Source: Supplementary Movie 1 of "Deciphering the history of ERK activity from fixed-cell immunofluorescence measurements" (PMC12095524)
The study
The authors film ERK activity in living cultured cells, then fix the same cells and stain them in repeated rounds for proteins downstream of ERK, to ask how a cell's ERK history relates to its final protein levels.

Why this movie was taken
It shows the live-then-fixed method in one field of MCF10A human mammary epithelial cells (non-tumour) carrying the FRET biosensor EKAR3.1, which reports the balance between ERK phosphorylation and opposing phosphatases. In the live part, grey/light orange means low ERK activity and dark orange/red means high. EGF (1 ng/ml) is added at 3 h. Images were taken every 6 min for about 19 h with a 20x objective; a clock (hr:min) is printed. The film then switches to greyscale immunofluorescence images made after fixation, each labelled with its target; the last is pRb (phosphorylated Rb, a cell-cycle-entry marker). These still images are not further time points. Single panel; scale bar 100 µm.

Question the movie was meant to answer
How does ERK activity vary over time and from cell to cell before and after EGF, and how strongly does each cell stain for each target at the end?

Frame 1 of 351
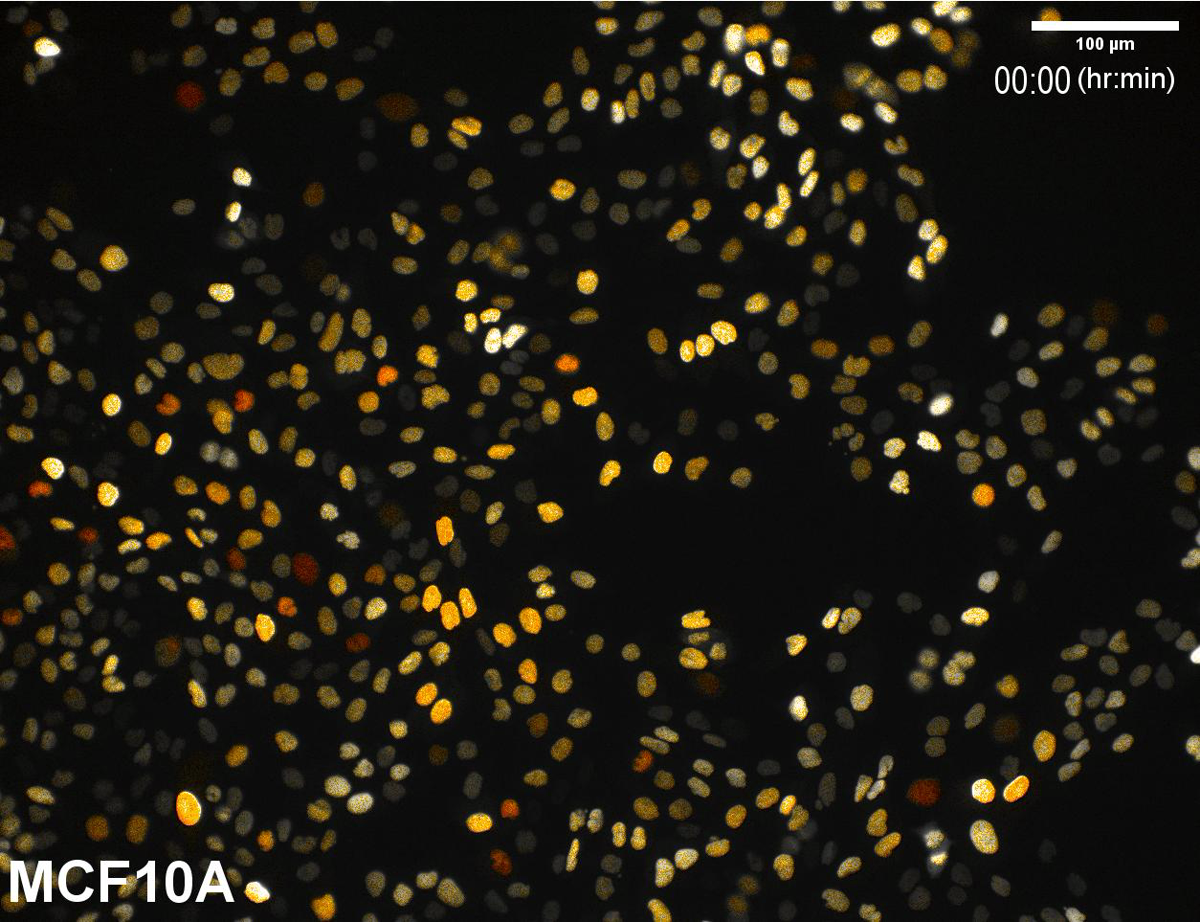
These MCF10A mammary epithelial cells read growth factor through the EGF receptor, which signals via Ras, RAF and MEK to ERK; active ERK enters the nucleus and drives expression of proteins such as Fos-family factors and cyclin D, which favour Rb phosphorylation and cell-cycle entry. Each reporter-bearing cell carries EKAR3.1, seen here in the nucleus, whose FRET state reports ERK phosphorylation set against phosphatases, so it can fall as well as rise. In other work on these cells, ERK often fires in pulses that differ between neighbours, partly because cells release their own EGFR ligands. The experiment will add a modest EGF dose at 3 h, follow each cell, then ask how much of that history its final protein levels retain.

Now, three hours before EGF, the population is mostly at low to intermediate ERK activity, but not uniformly: a scattered minority of nuclei, about 4%, already report high activity, often beside low neighbours. Residual or autocrine ligand, or local cell stress, probably sustains these; one frame cannot tell pulses from steady activity. Overall nuclear brightness mainly reflects how much reporter a cell expresses, not its ERK activity. The reporter-bearing cells leave wide spaces between them, which may be bare or may hold cells without visible reporter, so crowding cannot be judged from this signal alone.

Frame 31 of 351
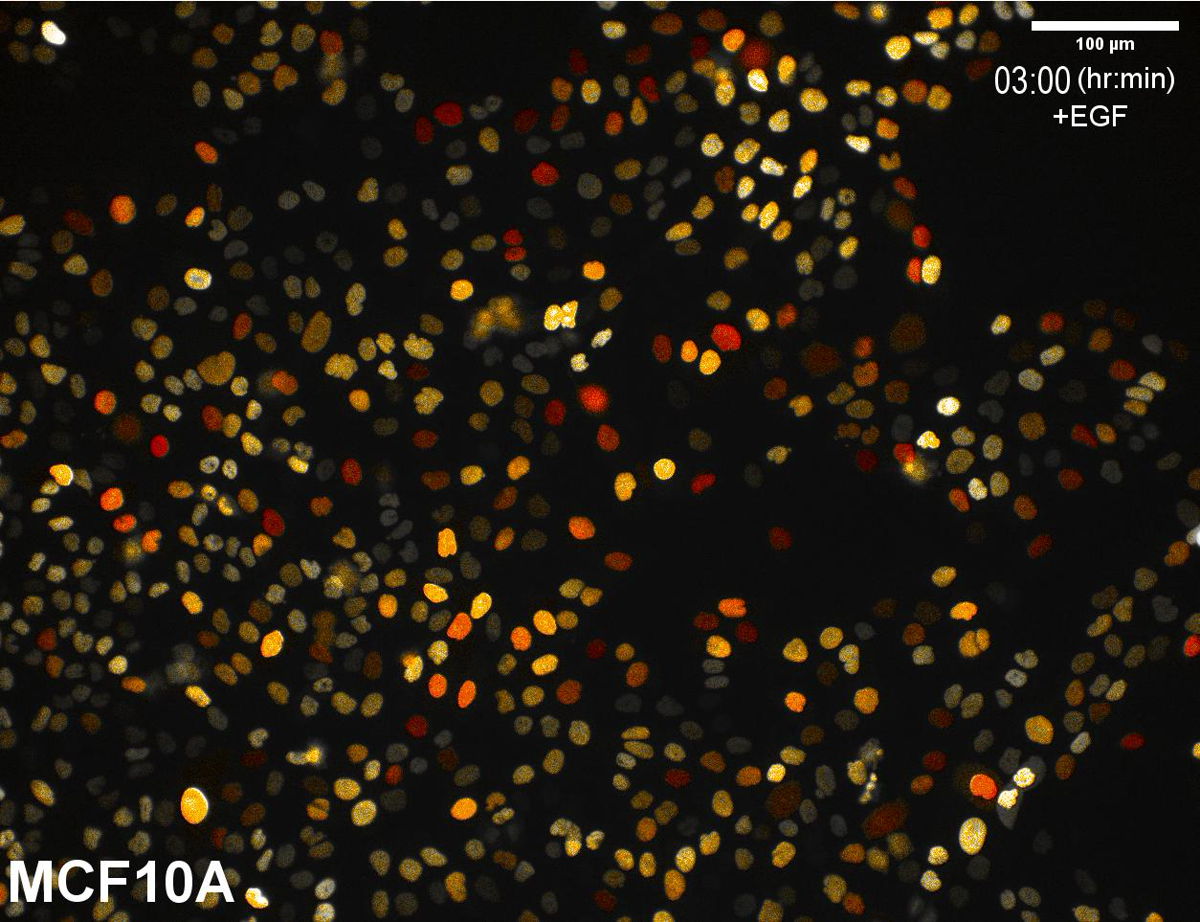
The population is now responding to EGF, and unevenly. For the first 2.5 h most cells held low to intermediate ERK activity while a few nuclei reported high, with the active cells changing over time, as expected for asynchronous autocrine or stress signalling. By the frame marked +EGF, many scattered nuclei had shifted to high activity together. The shift fits EGFR-to-ERK signalling, which takes only minutes, though the fluid addition itself may contribute.

Strong responders are common along the sheet's edges and gaps, whereas many cells in the crowded left side and upper cluster stay low or intermediate. Crowded cells probably have less accessible EGFR or stronger contact restraint, or simply lag.

Several nuclei fragmented or blurred out of focus, consistent with death and extrusion. Some early dim, diffuse "high-ERK" nuclei, which I attributed to ligand or stress, may instead be dividing or dying: in other work mitotic CDK1 also phosphorylates EKAR reporters.

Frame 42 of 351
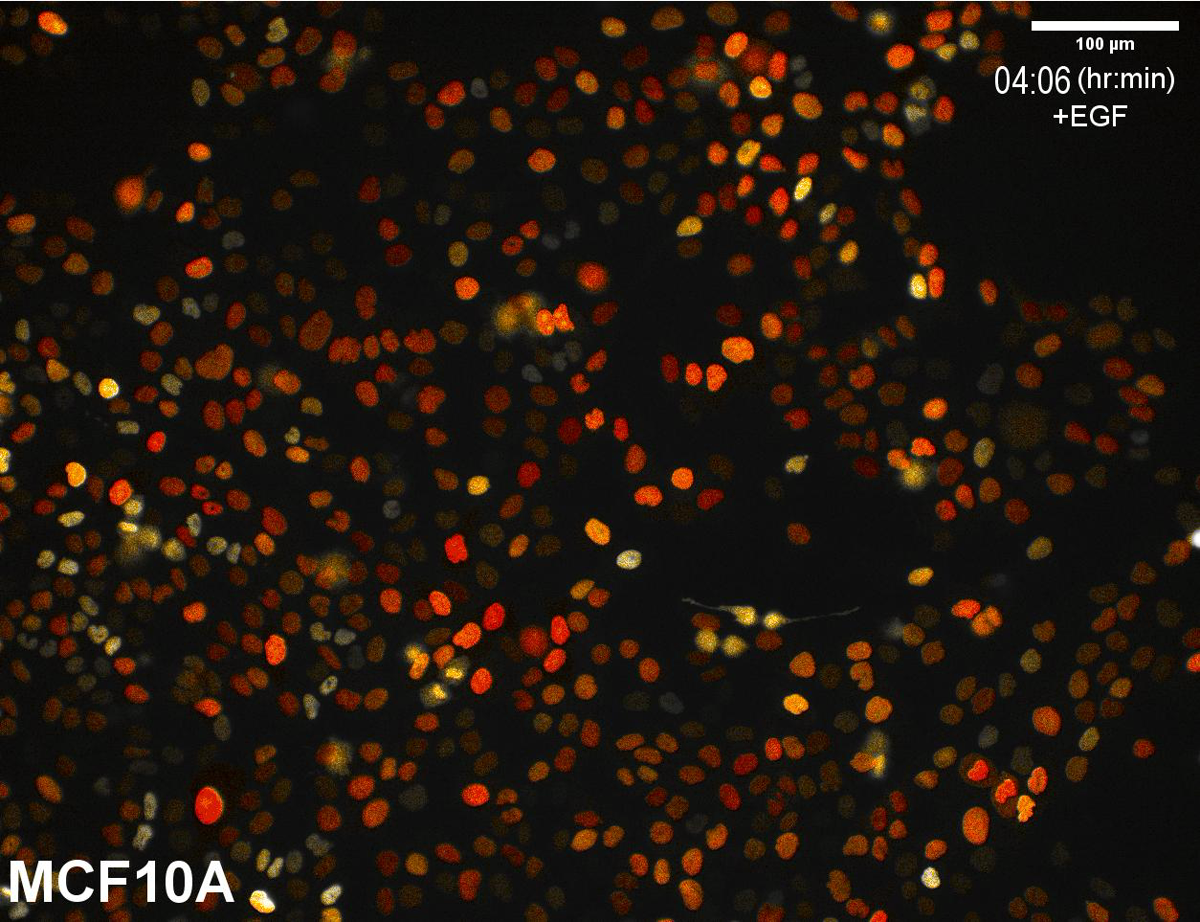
EGF drives ERK up almost synchronously, then the response partly adapts. By 03:12 about two-thirds of nuclei report high activity, including the crowded upper cluster; from about 03:36 many ease to intermediate-high, and by 04:06 a few, such as a cell beside the central gap, have fallen low. This fast rise and slower sag fits EGFR internalisation plus negative feedback on SOS/RAF, and perhaps DUSP induction, though EKAR cannot separate less ERK from more phosphatase. The main response follows the 03:00 frame, and crowding is not a general block: by now local spacing no longer predicts which cells respond, although low cells persist in the dense left side.

Dividing cells break the pattern. Near the central gap, two cells whose reporter spreads through the cytoplasm at 03:42, as after nuclear envelope breakdown, read high, then become low-reading daughter pairs by 04:06. This supports CDK1 phosphorylating the sensor in mitosis, a known side reaction of early EKAR designs in G2/M (PMC12616953). An earlier pair stays low from 03:06 to 03:42, then both sisters read high at 03:48, probably regaining EGF signalling.

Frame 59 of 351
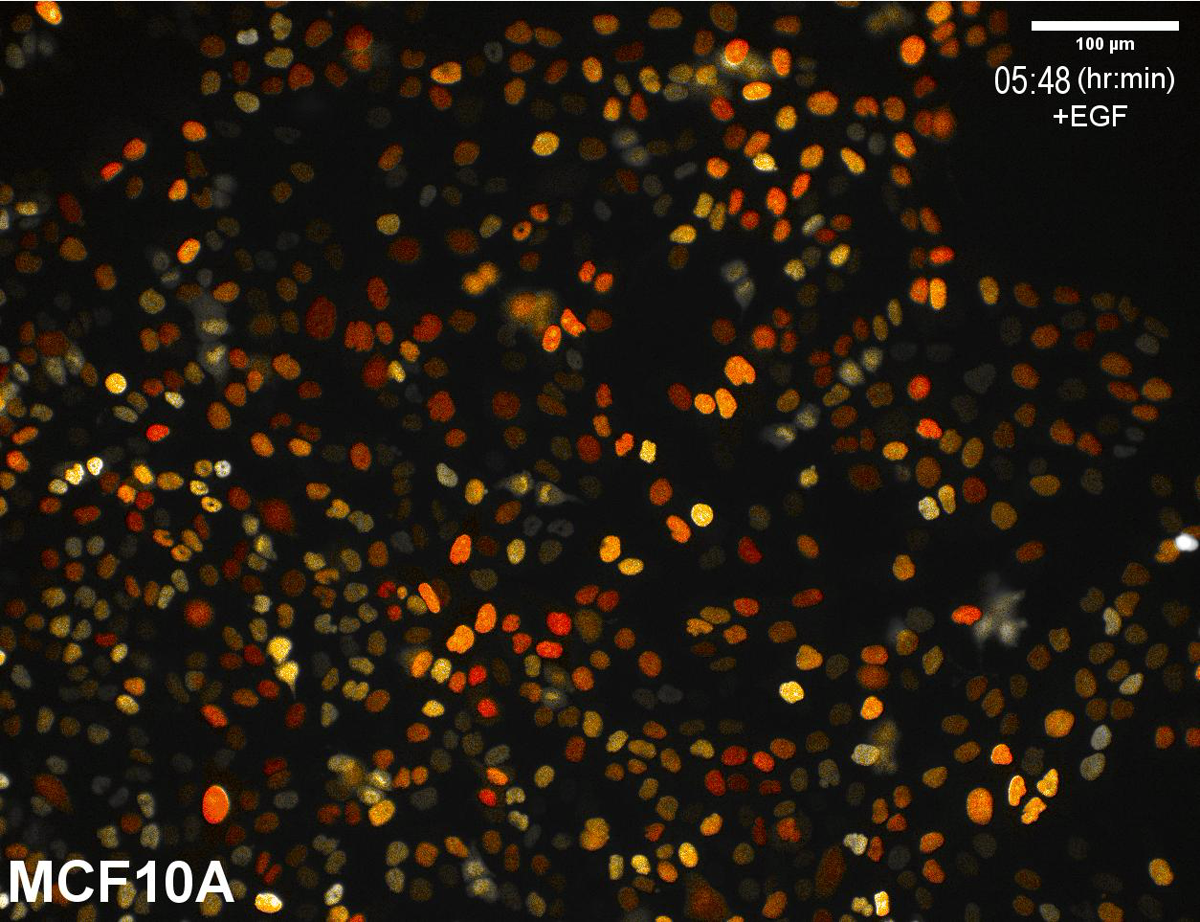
The population is leaving its shared EGF peak for a lower, less synchronised state. Between 04:06 and 05:48 the share of high nuclei drops from about 62% to 43%. The easing is broad, but outright switch-off is commoner on the left, where about a quarter of previously high cells end low, against about a tenth on the right. How closely a cell is packed does not predict its fall, so crowding alone is not the cause. Feedback and receptor downregulation probably set this lower average.

Individual cells do more than decay. In the trio beside the central gap, one cell drops by 04:42 and is high again at 05:12, while its neighbours follow different courses. A cell further down dips, rises around 04:42, falls by 05:00 and partly recovers. These look like ERK pulses under constant EGF.

Division is a separate source of change. The two daughter pairs from before regain activity at about 04:30 and 05:00, as nuclei re-form. Several diffuse, high-reading cells at 05:12–05:30 become low-reading pairs by 05:48, strengthening the case that mitotic "high" is CDK1 acting on the sensor rather than ERK.

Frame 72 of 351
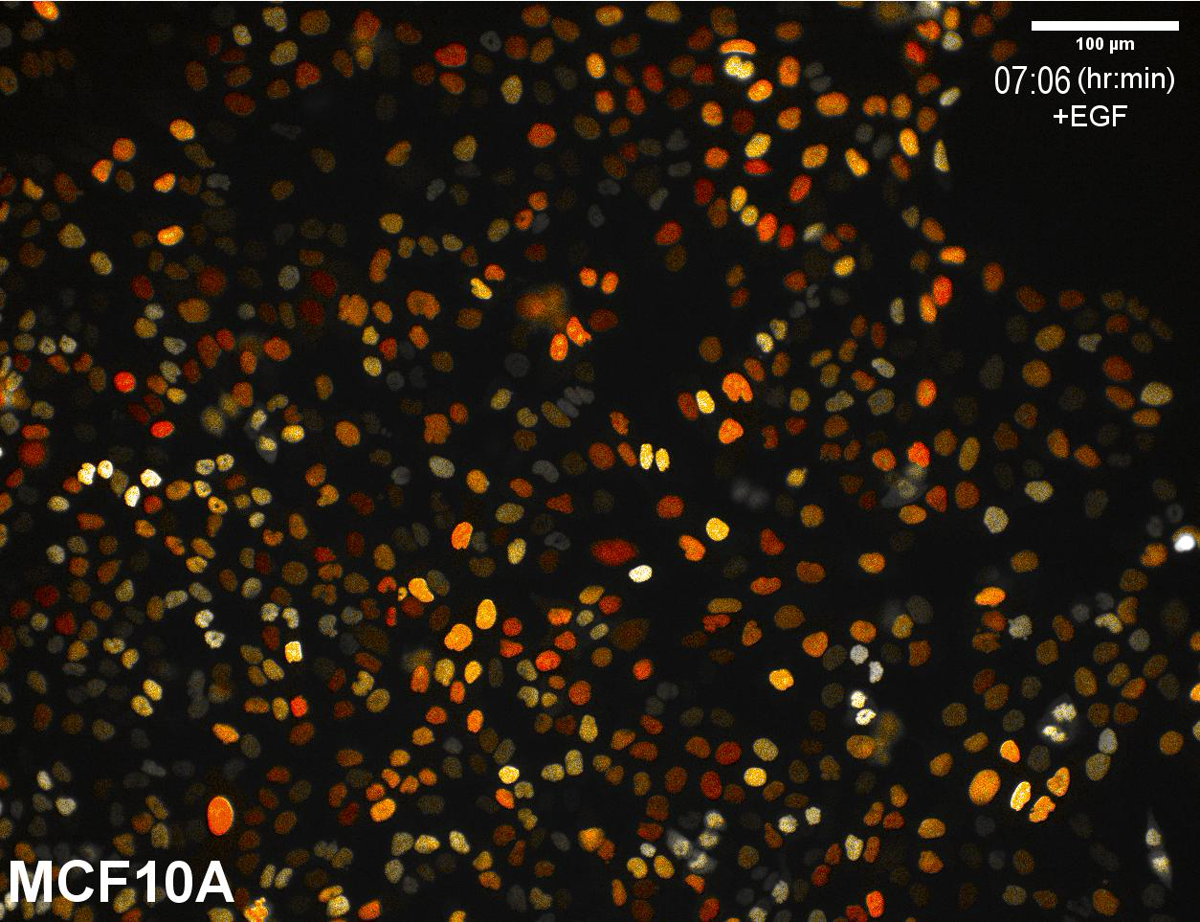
With EGF still present, the population eases a little further, to its lowest level since the response at about 06:54, when about 35% of nuclei read high, and neighbours keep following separate courses. In the trio beside the central gap, one cell settles to a lower level by 06:12 and stays there while the other two remain high. A cell further down falls low by 06:12, partly rebounds at about 06:40 and is low again by 06:54. Such irregular courses probably come from each cell's own balance of receptor supply, feedback and phosphatases.

Several cells finish mitosis. In the sparse area below the central gap, one yields a low-reading pair by 06:12; a second, enlarged and high-reading at 06:24, gives another by 06:36. Both pairs are still low at 07:06, as expected once CDK1 is lost and before EGF signalling recovers. At about 3–4 h of EGF, these cells were probably already committed to division beforehand. One diffuse body beside the upper gap, blurred since before EGF, persists throughout without dividing, so it is probably a dying or extruded cell; diffuse reporter alone does not prove mitosis.

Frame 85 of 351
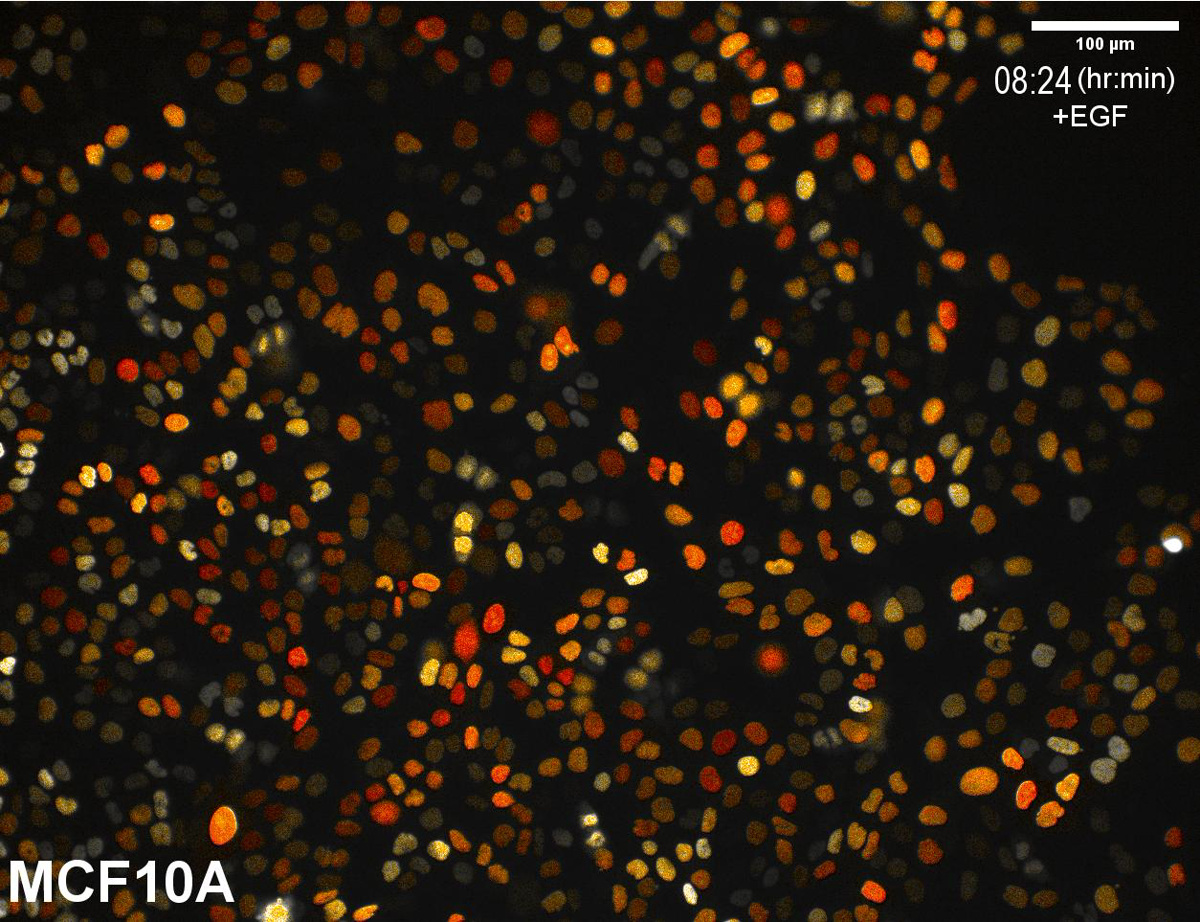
The population stays desynchronised at 4–5.4 h of EGF, but individual cells still switch ERK on abruptly. In the trio beside the central gap, the cell that had stayed low since 06:12 jumps to high by 08:12, showing that adaptation is reversible. A cell below it rises between 07:18 and 07:30 and remains high. Weakening feedback or local ligand release could release such jumps.

Daughter cells regain signalling too. In a low-reading pair below the gap, one sister rises by 07:18 and the other by 07:30. In a nearby mother that divides around 07:30, one daughter reads high by 08:00 while its sister remains low at 08:24. Shared parentage therefore does not fix recovery time, perhaps because receptors or phosphatases were split unevenly.

A high cell in the trio enlarges and blurs at 07:48, then becomes a lower-reading pair by 08:24. Its steady high reading before this was probably ERK; only the rounded phase suggests CDK1.

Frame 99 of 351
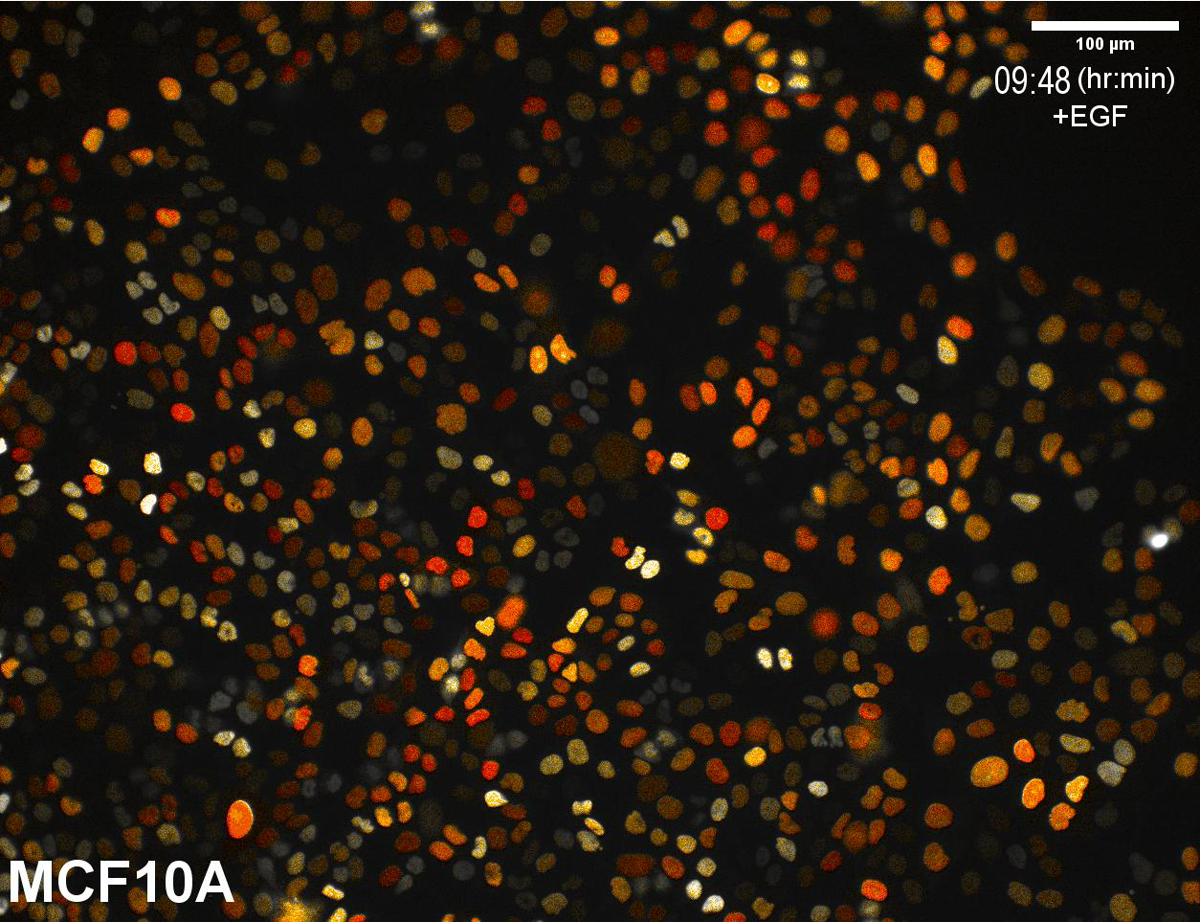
At about 5.5–7 h of EGF, the population average changes little, but individual cells still pulse and new daughters re-enter signalling at different speeds. Below the central gap, one cell in a tight group of three is low at 08:36, high by 08:54 and low again by 09:36. Just above it, two adjacent cells, probably sisters, are both high until 08:54, then one falls while the other stays high. A neighbouring cell stays high throughout, so neither shared EGF nor contact enforces a common state.

Two divisions give a useful contrast. Daughters beside the gap read low at 08:36 and high by 09:06. A pair further down, separate by 08:36, rises only partly around 09:06–09:18 and is low by 09:36. Return of ERK signalling after mitosis is thus not always lasting, perhaps reflecting inherited receptor or phosphatase levels.

Two neighbouring cells blur and read high at 08:54, then form four mostly low daughters by 09:18, again as CDK1 loss would predict.

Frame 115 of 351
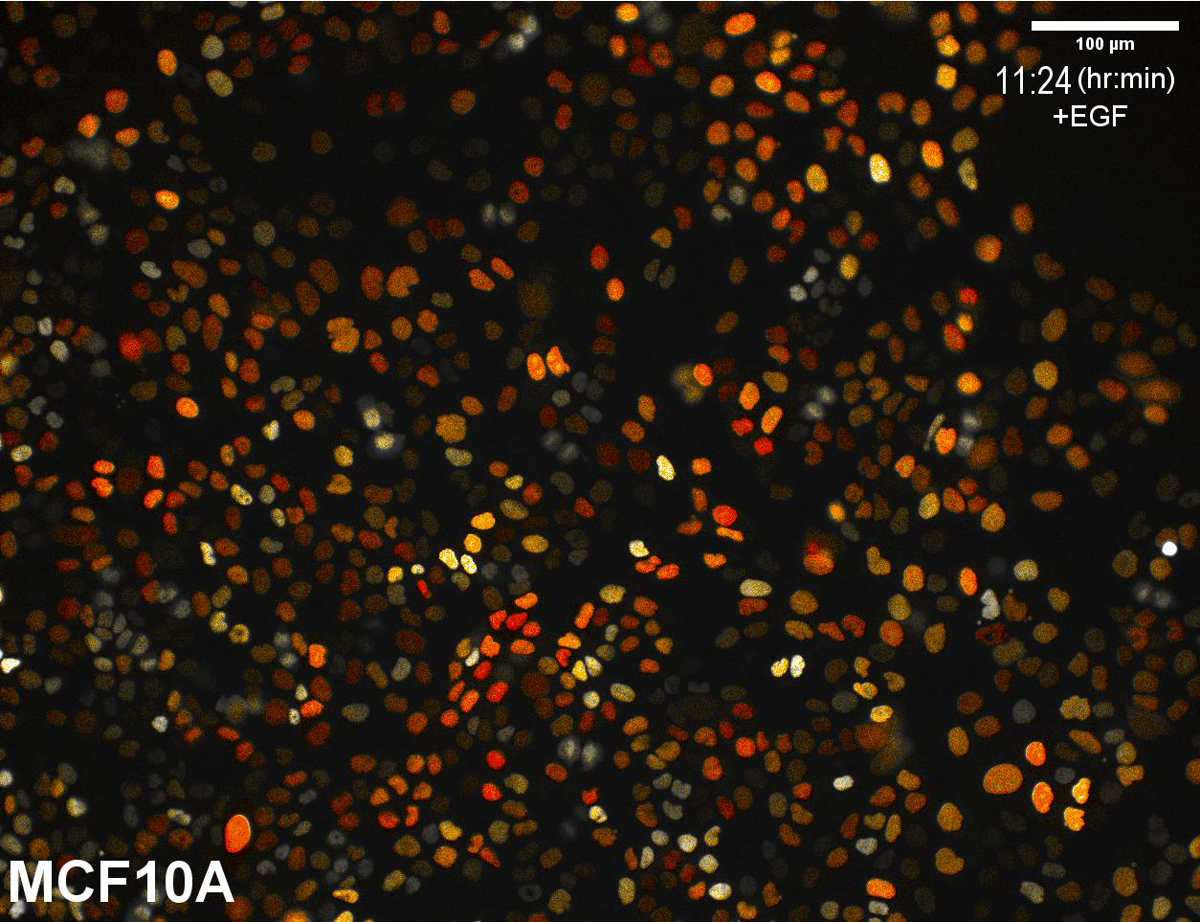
At about 6.8–8.4 h of EGF, ERK activity keeps being redistributed among cells, and one cluster now rises together. The two adjacent cells beside the central gap, probably sisters, trade states: the low one becomes high by 10:18 and stays so, while its partner falls from about 10:54 and is low by 11:24. Their earlier difference was therefore phase, not fixed identity. Left of the gap, a larger cluster goes from largely low or intermediate at 10:54 to mostly high by 11:24. Ligand shed by neighbours could couple these cells, as in ERK waves reported in other epithelia, but chance overlap of pulses is at least as likely: over this half hour, established neighbours 17–34 µm apart do not change together more than randomly paired cells.

Newborn cells recover in step. The four daughters born beside the steadily high cell all turn high by 10:00, within about 12 min of each other and some 50 min after birth, which fits a shared post-mitotic delay. A rounded, high-reading cell at 09:48 yields a low pair by 10:00 that regains high activity by about 10:30, whereas the older pair beside it stays mostly low throughout, so its weak signalling is more than a brief post-mitotic lag.

